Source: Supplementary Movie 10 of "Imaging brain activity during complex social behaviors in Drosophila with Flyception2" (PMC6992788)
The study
The authors build a system that follows a freely walking adult male Drosophila with moving mirrors and images his brain through a window in the head, and use it to record neurons during social behaviour.

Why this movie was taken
It records fru-expressing P1 neurons in a male copulating with a female. P1a-Gal4 drives GCaMP6s (calcium sensor) and myr-tdTomato (calcium-independent reference). Panels, left to right: arena view (blue dot, male; red dot, female); infrared fly view of three reflective beads on the male's head coverslip; tdTomato; GCaMP6s; tdTomato with the GCaMP6s/tdTomato ratio overlaid in rainbow pseudocolour on the segmented P1 neurons. Head images are computationally rotated and centred so the male faces the bottom. A slashed-o symbol marks frames excluded from quantification for image quality. Arena is 44 × 40 mm. Fluorescence was acquired at 50 Hz; the interval between movie frames is not stated, and no clock or scale bar is visible in the frames checked.

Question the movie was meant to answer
What is the P1 calcium signal in the male during copulation, and does it change over the recording?

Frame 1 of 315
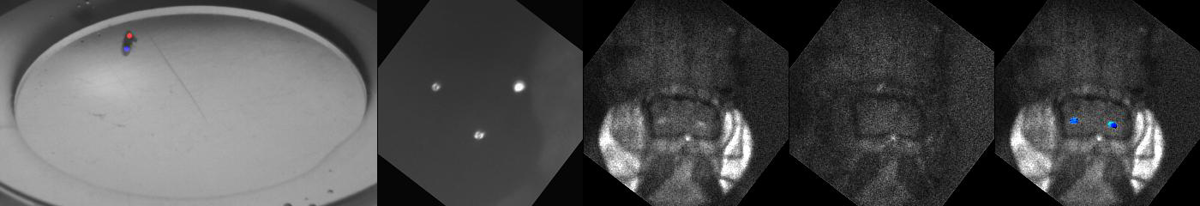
The male's P1 neurons appear to be at low calcium at the start of this recording, while he sits in close contact with the female. The two flies' markers lie end to end near the arena wall, as expected for a mounted pair, though genital coupling cannot be resolved at this scale.

P1 neurons are a male-specific, fruitless-expressing cluster on each side of the brain. In other work they integrate the female's pheromonal and visual cues and, once excited, promote pursuit and song. Calcium enters active P1 cells and brightens GCaMP6s, while membrane-bound tdTomato is calcium-independent, so their ratio corrects for much of the head movement and focus change.

Through the head window, tdTomato reveals a faint pair of P1 regions, one per hemisphere. GCaMP6s barely rises above background there, and both segmented regions sit at the low end of the ratio scale. The much brighter structures flanking the window are probably the compound eyes and surrounding cuticle, not P1 tissue.

P1 drive may therefore be low once courtship has given way to mating. Weak GCaMP6s expression could also give a low ratio, and no courtship baseline is shown here. The recording will test whether P1 stays quiet or becomes active as copulation proceeds.

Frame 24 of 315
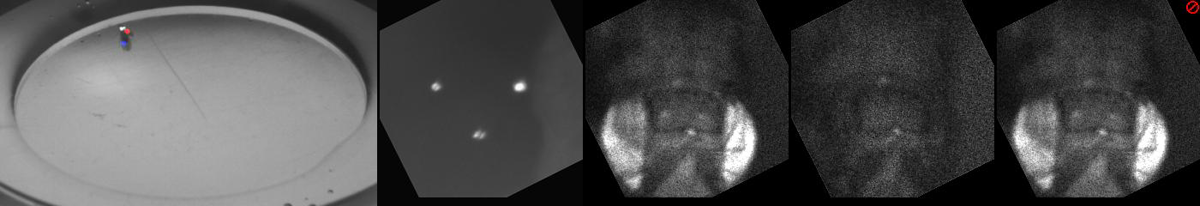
The male's P1 neurons stay at low calcium while he remains in close contact with the female, with no sustained rise in the frames that can be scored. The ratio is low in both hemispheres, but the one beside the banded, outlined eye sits lower than the other almost throughout. GCaMP6s is so near background that this offset could come from focus, depth or expression as easily as from a calcium difference, and the frame-to-frame flicker on each side is probably noise.

The pair stays joined end to end and edges roughly a millimetre toward the wall, female end first. The male's heading turns by about 25 degrees over the first 14 frames and then nearly stops. P1 stays quiet through this turn, which fits a male no longer pursuing the female. It does not show that mating itself suppresses P1, since sensory input and motor state probably both differ from courtship.

Three brief moments are excluded from quantification (frames 19, 20 and the current one), and head structures are softened in both channels at the current one, pointing to head motion or defocus. The missing ratio there says nothing about P1 activity.

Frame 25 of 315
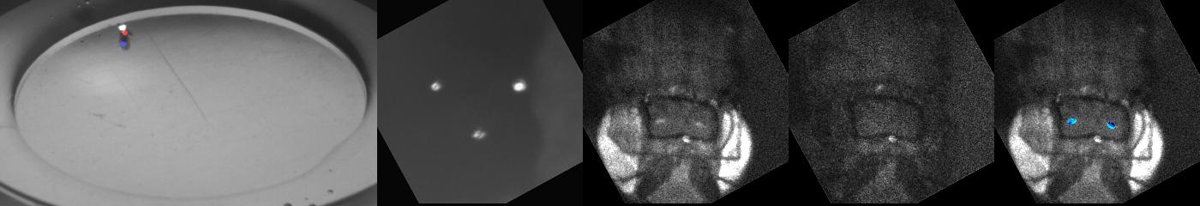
The male's P1 neurons are still at low calcium now that they can be scored again. tdTomato resolves a compact P1 region in each hemisphere, while GCaMP6s barely stands out from the surrounding brain there, so both ratios stay near the low end of the scale. The ratio varies within each small region, but with so little GCaMP6s signal this is probably noise or slight misalignment rather than calcium differences between P1 processes.

The window edge and eyes sharpen in a single step as the male's heading swings back by about 5 degrees, which supports head motion, not a neural change, as the cause of the excluded frame. A brief P1 response could have been missed. However, even the faster sensor GCaMP6f takes about 0.4 s to fall by half at fly motor terminals in other work (PMC4846379), so a large, very recent response would probably have left some signal, though the frame interval is unknown.

The male remains end to end with the female by the wall, so P1 quiet still accompanies sustained contact without visible pursuit.

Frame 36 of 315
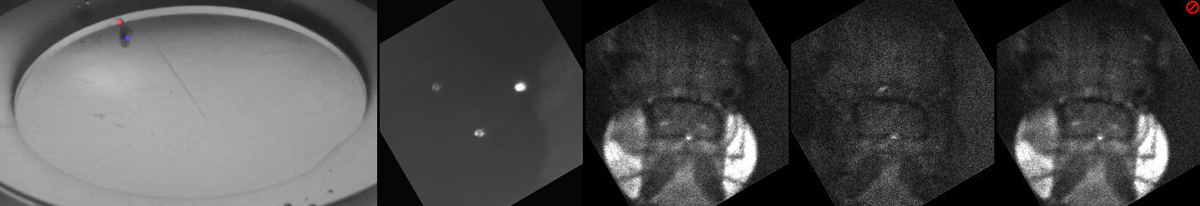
The male's P1 neurons show no calcium rise in either hemisphere that can be scored while he stays in close contact with the female. The ratio stays near the low end on both sides. It remains somewhat higher in the same hemisphere as before for nearly the whole stretch. With GCaMP6s so close to background, that steady asymmetry could reflect unequal expression, depth or background light rather than one side being more active.

The current frame is excluded again, though tdTomato still faintly shows the P1 regions. One head bead has dimmed to less than half its earlier brightness over a few frames, so a head tilt is a likely reason for the exclusion. No bright P1 signal stands out in GCaMP6s, which argues against a large hidden response but cannot rule out a small one.

The joined bodies creep slightly closer to the wall as one continuous shape. The female's marker jumps to the wall in a single step while the bodies keep their position, so the wider marker spacing is a tracking change and not a separation or a sudden shift of posture.

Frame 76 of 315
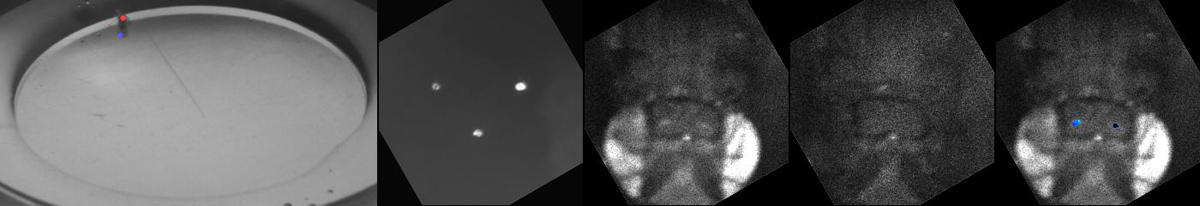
The male's P1 neurons show no calcium rise while the joined pair moves about 2 mm farther toward the wall, female end leading. He keeps almost the same heading, so he travels with her as one compact body rather than pursuing her. She may be walking and carrying him, but their legs are not resolved.

More than half of this stretch is excluded from quantification, so P1 is sampled only in part. Whenever it can be scored, both hemispheres sit low on the ratio scale and GCaMP6s barely stands out from the surrounding brain. One hemisphere stays modestly higher, while the other drops to the bottom of the scale in the current frame. The eye edges and P1 regions in tdTomato are also softer now, so that drop is probably focus or noise on a very weak signal rather than P1 falling more silent.

The male's head appears to tilt at least twice. One bead dims through most of the excluded frames and brightens again in between, and the outline of one eye changes, which strengthens head tilt as the main reason for exclusion. He may be making small postural adjustments or being jostled as the pair moves, without detectable P1 recruitment.

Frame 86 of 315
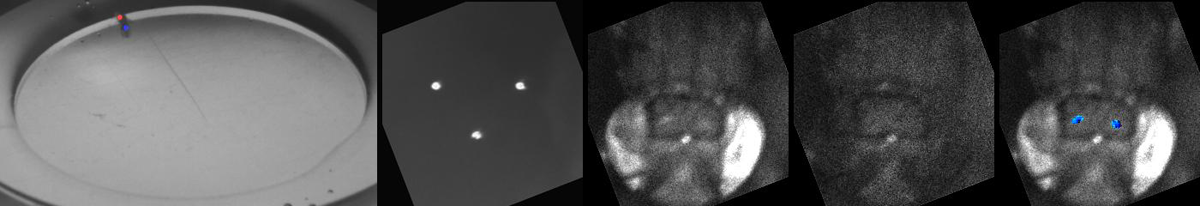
The male's P1 neurons stay at low calcium as he turns by about 9 degrees while still in contact with the female. The hemisphere that had fallen to the bottom of the ratio scale does not recover smoothly: it returns to its usual low values and then drops almost wholly to the bottom again for single frames, before nearly matching the other side in the current one. GCaMP6s does not visibly brighten in that P1 region, and tdTomato is also weaker there. Such frame-by-frame switching is faster than calcium would be expected to change GCaMP6s, so it supports noise or defocus on a weak signal.

The male's head probably rolls slightly by the end: one eye appears broader, and the bead that had faded regains its brightness. P1 shows no clear response to this adjustment. The ratio was scored while that bead was still partly dim, so moderate dimming alone does not cause exclusion.

The flies' markers hop closer together, but their bodies remain one shape with the female end at the wall. The real movement is the male's slow change of heading, consistent with the joined pair shifting posture rather than renewed pursuit.

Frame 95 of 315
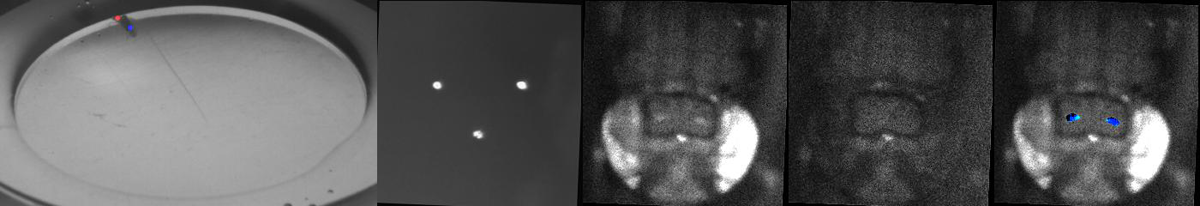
The male's P1 neurons stay at low calcium through a steady turn of about 20 degrees, made while he remains against the female by the wall. Both hemispheres are scored at each moment, and their ratios flicker within the low range without a lasting rise above it. A left-right difference that had held since the start now narrows: the hemisphere that had read lower comes up toward the other, while the other stays much as before.

This change coincides with the head roll and turn, which alter how the window and eyes present themselves. It is therefore probably a change in focus, depth or background over one P1 region rather than new calcium on that side, although a small one-sided rise cannot be excluded. High and low patches that move about within each region are better explained by noise on a weak GCaMP6s signal.

The window edge is crisp in GCaMP6s and tdTomato shows both P1 regions, yet GCaMP6s barely stands out there. Defocus is therefore unlikely to be hiding a strong response, though weak expression remains possible. The male probably pivots with the female as the pair adjusts posture, and P1 shows no detectable recruitment during this turn.

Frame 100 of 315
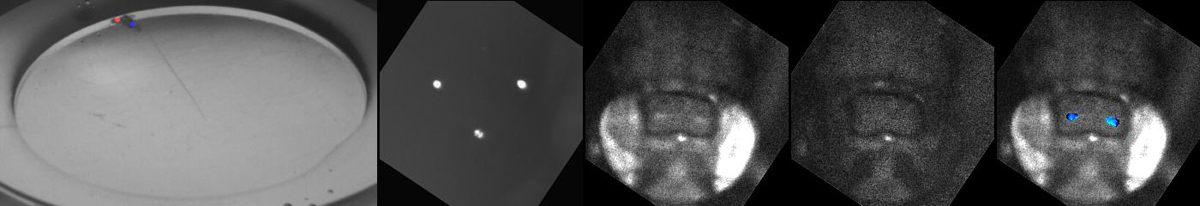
The male's P1 neurons stay at low calcium through a faster turn of roughly 30 degrees, made while he remains against the female. He turns slowly at first, then most of the rotation comes in the last two steps. The joined body swings to lie more nearly along the wall, with its female end almost fixed, so the pair is probably repositioning together, though which fly drives the turn cannot be seen.

The one excluded frame falls within the fast phase. The bright spot at the window's front edge is drawn into a short arc there and the eyes smear, while the three beads stay sharp, so rotation during the fluorescence exposure explains this exclusion better than the head tilt favoured earlier.

Once the head is sharp again, both P1 regions return to similarly low ratios, with only the usual flicker, and GCaMP6s shows no lingering glow. Even brisk movement thus brings no detectable P1 recruitment, which suggests that P1 activity is not simply tied to body motion, within this weak signal's limits.

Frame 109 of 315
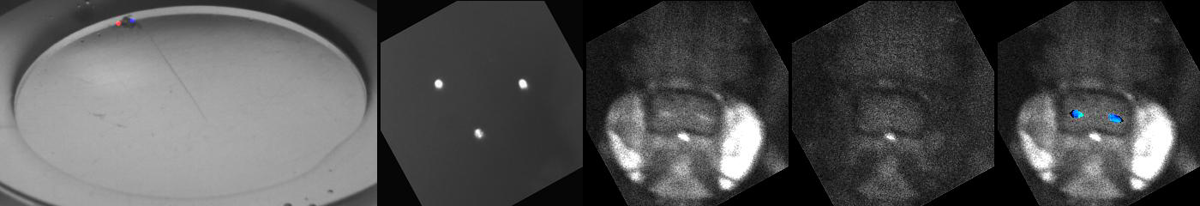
The male's P1 neurons stay at low calcium as the joined pair keeps pivoting, adding roughly another 25 to 30 degrees to his heading change. The turn is uneven, slow through the middle and faster in the last step, when his end swings toward the wall and the female's end shifts slightly away from it. This looks like two coupled bodies repositioning together, with no sign of separation or pursuit.

In the hemisphere beside the brighter eye, much of the P1 region briefly drops to the bottom of the ratio scale, then returns to its usual low values. The window edge and P1 regions soften at that same moment, so lost focus on a weak GCaMP6s signal probably explains the dip, not a fall in calcium.

The bright spot in front of the window streaks at the start and end of this stretch, yet both frames are scored, so mild rotational blur does not by itself cause exclusion. No GCaMP6s rise follows either movement, adding to the evidence that repositioning does not strongly recruit P1.

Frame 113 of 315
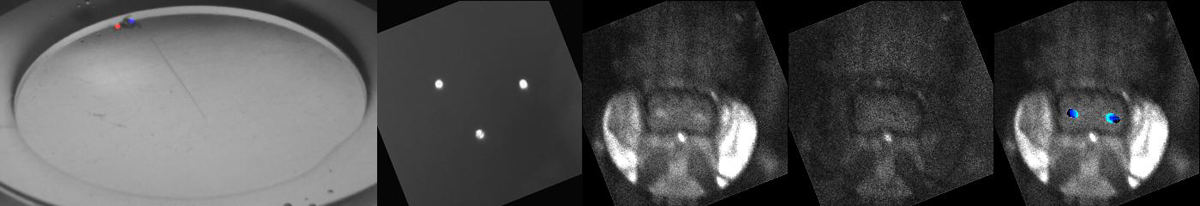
The male's P1 neurons remain at low calcium as he turns only about 7 degrees more, so the faster pivot has given way to a slow adjustment. His end of the joined pair barely moves along the wall, and the two flies stay in contact.

The P1 region beside the brighter eye shows its highest ratio so far for one frame, most clearly at its edge nearest that eye, then falls back by the current frame. GCaMP6s over that region rises slightly with it, but no distinct bright spot appears. The other hemisphere also rises in that same frame, to a smaller degree, and also falls back in the next.

A rise on both sides could suggest a shared P1 response, but its timing argues against one. Even the faster sensor GCaMP6f takes about 0.4 s to fall by half at fly motor terminals (PMC4846379), so GCaMP6s should not vanish in one frame if frames follow each other at the 50 Hz acquisition rate. A brief change in focus or background as the head settles, acting on two weak signals, is more likely. P1 still shows no sustained recruitment.

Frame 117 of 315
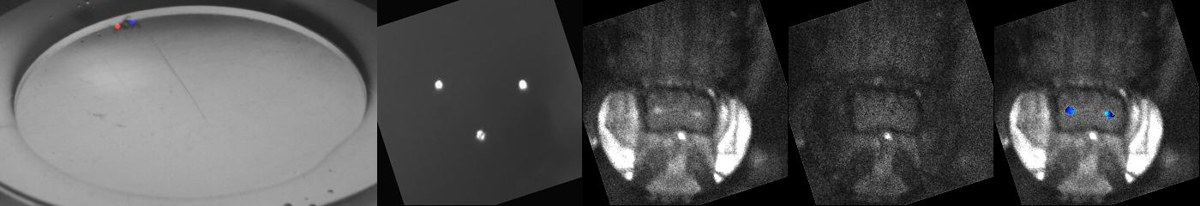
The male's P1 neurons remain at low calcium as the pair's pivot nearly stops. His heading changes by only a few degrees, and the two flies stay in contact by the wall with little displacement. The quiet seen during the turn therefore continues into near-stillness, with no delayed P1 rise visible after the movement.

tdTomato now resolves the P1 regions as small, distinct spots, and banding inside the brighter eye becomes clearer, so the head has probably settled into better focus or tilted slightly. GCaMP6s still shows no matching spots in the brain. Every frame is scored, which makes defocus an unlikely explanation for the low signal here, although weak GCaMP6s expression could still conceal a small response.

Within the P1 region beside the brighter eye, the ratio evens out for two frames before the edge nearest the eye drops to the bottom of the scale again. Without a GCaMP6s change, this is more likely noise or channel misalignment than calcium moving between P1 processes.

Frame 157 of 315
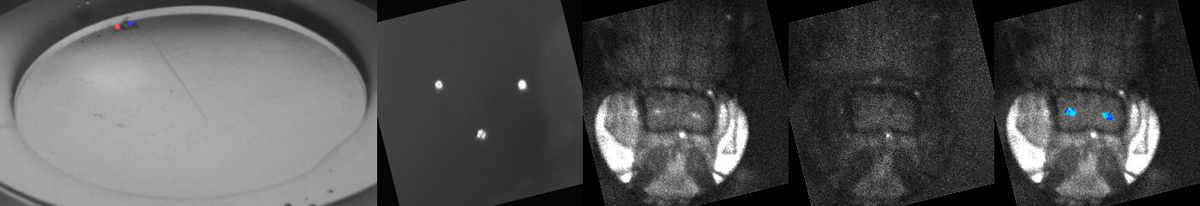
The male's P1 neurons stay at low calcium through the longest near-still stretch so far, as he remains against the female by the wall and his heading drifts only a few degrees. Every frame examined is scored and tdTomato keeps both P1 regions distinct, so this quiet does not depend on movement or poor focus.

The P1 region beside the brighter eye rises for one frame midway and falls back by the next. In the current frame both hemispheres sit slightly higher together, still low on the scale. A matched rise could be a small shared P1 response, but GCaMP6s does not visibly brighten, so noise or a background change affecting both sides is at least as likely. It would need to persist to count as recruitment.

The edge of that region nearest the eye is at the bottom of the scale in most frames, although it recovers in the current one. Such a recurring location favours slight channel misalignment over purely random noise, and gives little reason to infer differences between P1 processes.

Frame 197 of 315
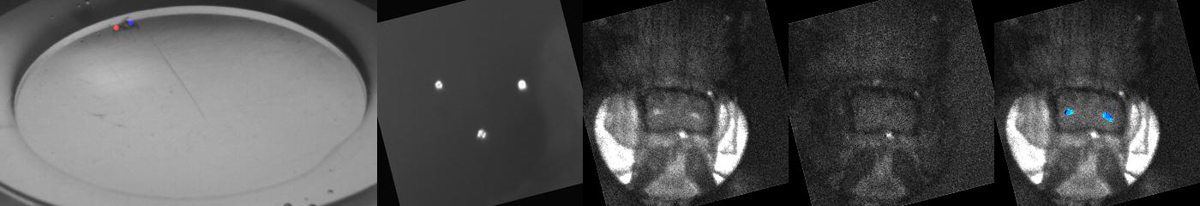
The male's P1 neurons stay at low calcium through another near-motionless stretch against the female, so the small matched rise seen last time did not develop into recruitment. Both hemispheres fall back together in the very next frame and then flicker about the same low level as before. They are slightly higher together again at the end, but GCaMP6s shows no distinct spot over P1, and this change is no larger than the flicker along the way. A matched rise that disappears in one frame is shorter than a GCaMP6s response would be expected to last, so noise or a background change affecting both sides is the likelier source.

The male's heading hardly changes and the pair holds its place by the wall. tdTomato keeps both P1 regions visible and every frame is scored, so the quiet is again not explained by movement or lost focus.

In two frames the outer edges of both P1 regions drop out, on opposite sides of the brain. A simple sideways channel shift would not readily do this. Weak signal at the segmentation borders is probably a better explanation.

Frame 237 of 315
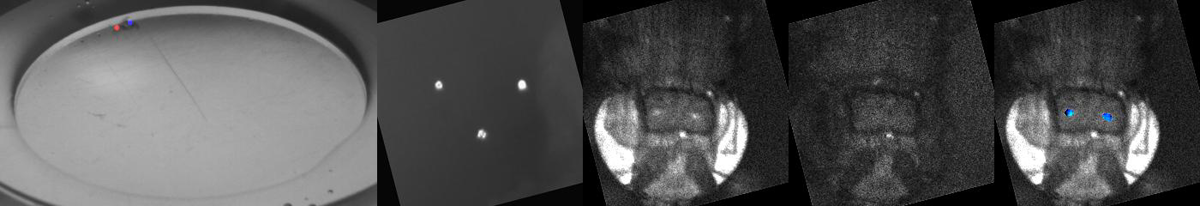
The male's P1 neurons stay at low calcium, and he remains almost motionless against the female by the wall. The slightly higher matched ratio that opened this stretch is gone in both hemispheres by the next frame, after which the two sides fluctuate with no visible relation to each other. GCaMP6s still shows no P1 spots, so this independent flicker favours noise over a shared P1 response. Neither side carries a high or low value over into the following frames, as a slowly decaying GCaMP6s response should if the frames are closely spaced.

The outer edge of each P1 region drops to the bottom of the ratio scale at different moments, sometimes on one side and sometimes on the other. This supports weak signal at the segmentation borders over a fixed channel shift.

tdTomato keeps both regions visible, the beads hold steady and every frame is scored. P1 quiet therefore continues through stable contact, with no sign of a slow build-up as the recording proceeds. A small response below GCaMP6s detection remains possible.

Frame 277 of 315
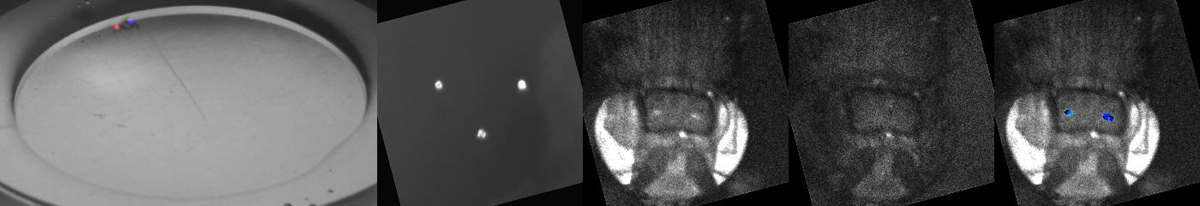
The male's P1 neurons stay at low calcium as he remains nearly motionless against the female by the wall, so the quiet extends through another stretch of stable contact without a slow build-up.

The two hemispheres flicker out of step. The P1 region away from the brighter eye falls near the bottom of the ratio scale twice and recovers each time while the other side holds slightly higher. In the current frame the roles reverse. GCaMP6s shows no P1 spots at any of these moments, so this is probably noise on a near-background signal rather than the hemispheres taking turns being active.

Low-ratio patches now also appear on the midline-facing side of the P1 region beside the brighter eye, not just its outer edge. This fits weak signal at the segmentation borders generally. tdTomato keeps both regions visible, and every frame examined is scored, so lost focus is an unlikely explanation for the quiet.

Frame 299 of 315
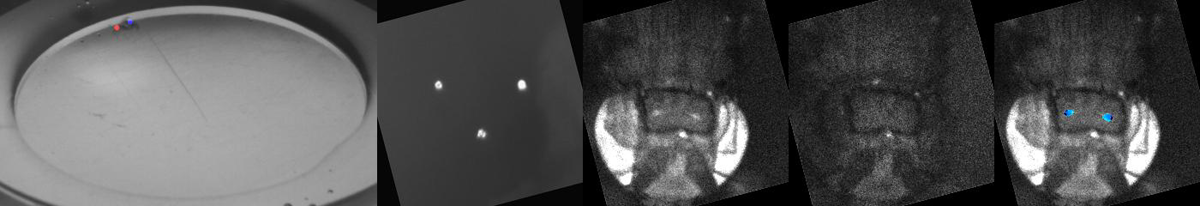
The male's P1 neurons still show no clear recruitment as he stays nearly motionless against the female by the wall. The P1 region beside the brighter eye flickers up and down from frame to frame, without a steady climb. Midway it stays modestly higher for three frames in a row (288 to 290), then falls back to its usual low values in one step with its outer edge dropping out.

This outlasts the single-frame jumps seen earlier, and a run this high is unusual for purely random flicker, so a small one-sided calcium change deserves consideration. GCaMP6s over the region is slightly raised in the first two of these frames but forms no distinct spot. The opposite P1 region stays within its usual low range. The abrupt fall is hard to reconcile with slow GCaMP6s decay if the frames follow at the 50 Hz acquisition rate. A brief shift in the background of two weak signals is therefore at least as likely.

tdTomato keeps both regions visible, the beads are steady and every frame is scored, so neither obvious movement nor lost focus explains the swing. Near the end of the recording, P1 shows no upward trend during this sustained contact.

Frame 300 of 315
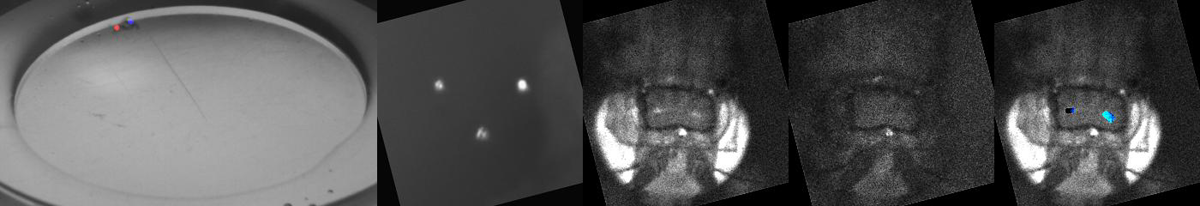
The male's head shifts abruptly after the long still stretch, and his two P1 ratios split in opposite directions without clear evidence of neural recruitment. The P1 region beside the brighter eye rises modestly, still in the lower part of the scale, while the opposite region shrinks and falls mostly to the bottom.

On the rising side tdTomato dims at the same step by about a quarter relative to the surrounding brain, and GCaMP6s shows no new bright spot. tdTomato does not respond to calcium, so the ratio there probably rises at least partly because its reference signal fell. The reflective beads change unequally: the rear one on the falling side and the front one lose peak brightness and spread, and the window edges and structures in front of it change slightly. A small head tilt therefore probably altered focus, background and segmentation differently on each side.

The flies stay in contact by the wall with almost no displacement and the male's heading is unchanged, so he may be making a head-only adjustment. A sustained ratio rise with a matching GCaMP6s increase would be needed to suggest P1 activity.

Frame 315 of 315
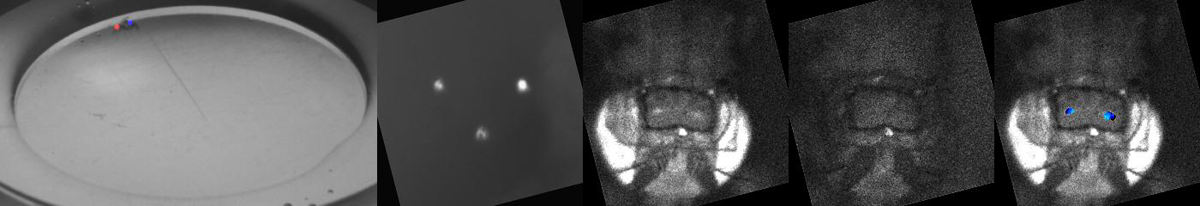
The male's P1 neurons end the recording at low calcium, with no sustained rise after the head shift. The region away from the brighter eye recovers from the bottom of the ratio scale in the very next frame, too fast for a calcium-driven GCaMP6s change if frames are closely spaced. The opposite region stays slightly higher for about eight frames, then subsides until its outer edge drops out again.

GCaMP6s over that higher region does not clearly increase or form a P1 spot. tdTomato there stays dimmer than before the shift through to the end, and the beads keep their altered appearance, so the head remains tilted. The tilt therefore probably raised the ratio by weakening the calcium-independent reference rather than by revealing P1 activity. The later decline while the tilt persists suggests that noise adds to it.

The pair remains joined by the wall, nearly motionless. Across the recording, P1 shows neither clear activation nor a trend, through both repositioning and stillness. This fits low P1 drive during copulation, but without a courtship baseline the movie cannot show that mating suppressed P1, and weak GCaMP6s could hide small responses.

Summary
P1 neurons are male-specific, fruitless-expressing cells that, in other work, are excited by female pheromones and trigger courtship (PMC4695383). Calcium entering active P1 cells brightens GCaMP6s, while tdTomato marks the same cells regardless of calcium, so their ratio reports activity with partial correction for movement.

The frames carry no clock, so times are frame numbers; if every 50 Hz exposure is shown, the whole movie lasts only about 6 s. From frame 1, the male is end to end with the female, as expected for a mounted pair. By about frame 76 the pair has moved roughly 4 mm to the wall, female end leading. Between about frames 86 and 113 the male's heading turns by about 90 degrees as the pair pivots to lie along the wall. The pair then stays almost still to frame 315, apart from a small head tilt at frame 300.

Throughout, tdTomato shows a P1 region in each hemisphere, but GCaMP6s barely exceeds background there. Ratios flicker low, with brief rises such as a one-frame rise on both sides at frame 112 and a three-frame, one-sided rise at frames 288–290. One hemisphere reads lower than the other until the head rolls near frames 86–95, after which they nearly match. Most swings are probably noise or changes in head pose, so P1 shows no clear recruitment.

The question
Wherever P1 could be scored, its calcium signal is low in both hemispheres and shows no sustained change. Frames 1, 113, 237 and 315 show this best: tdTomato reveals P1, yet GCaMP6s has no matching bright spots. Frames 86–113 extend the result to repositioning. In the nearly still frames 117–299 there is no detectable trend, the two hemispheres fluctuate independently, and almost nothing carries over from one frame to the next.

The paper's companion movies supply a comparison this movie lacks. With the same reporters, a courting male (Supplementary Movie 9) and one interacting with his mate after copulation (Supplementary Movie 11) reach clearly higher ratios that persist across frames, with GCaMP6s spots visible over P1. An isolated male (Supplementary Movie 8) stays as low as this copulating one. In other work, P1a neurons also express an activity marker after courtship but hardly at all in males kept alone (PMC11604218). P1 during this stretch of copulation therefore looks like the unstimulated state rather than courtship.

Limits remain. The comparison assumes a shared ratio scale, and it is not stated whether the males are the same, so weak expression here could still hide small responses. The movie does not include the change from courtship to mating, so it cannot show what lowers P1. Twenty-seven frames are excluded, most of them between 34 and 72. Genital coupling is not resolved, so copulation itself comes from the background.

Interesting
1. The pair repositions without P1 recruitment (frames 86–113). P1 may be uncoupled from body movement during mating, or the female may be carrying a passive male. I am fairly sure of the movement, but unsure who drives it. Filming both flies' legs while imaging P1 in courting and mating males would separate these.

2. The pair moves to the wall with the female's end leading, then becomes almost still. She may choose a resting place, or the pair may settle as mating proceeds. The sequence is clear, but its cause is a guess from one pair. Many timed copulations, including some with immobilised females, would test it.

3. The P1 ratios vary out of step between hemispheres, and head pose shifts them: at frame 300 tdTomato dims on one side just as its ratio rises. The rise at frames 288–290 is higher than random flicker usually gives, yet ends in one frame, which a slow sensor should not allow at 50 Hz. My confidence in real calcium changes is low. The paper's males with calcium-insensitive GFP in P1 (Supplementary Movies 5 and 6) offer the right control; matching their frames to these for head tilt and signal strength would show how much of the swing is optical.

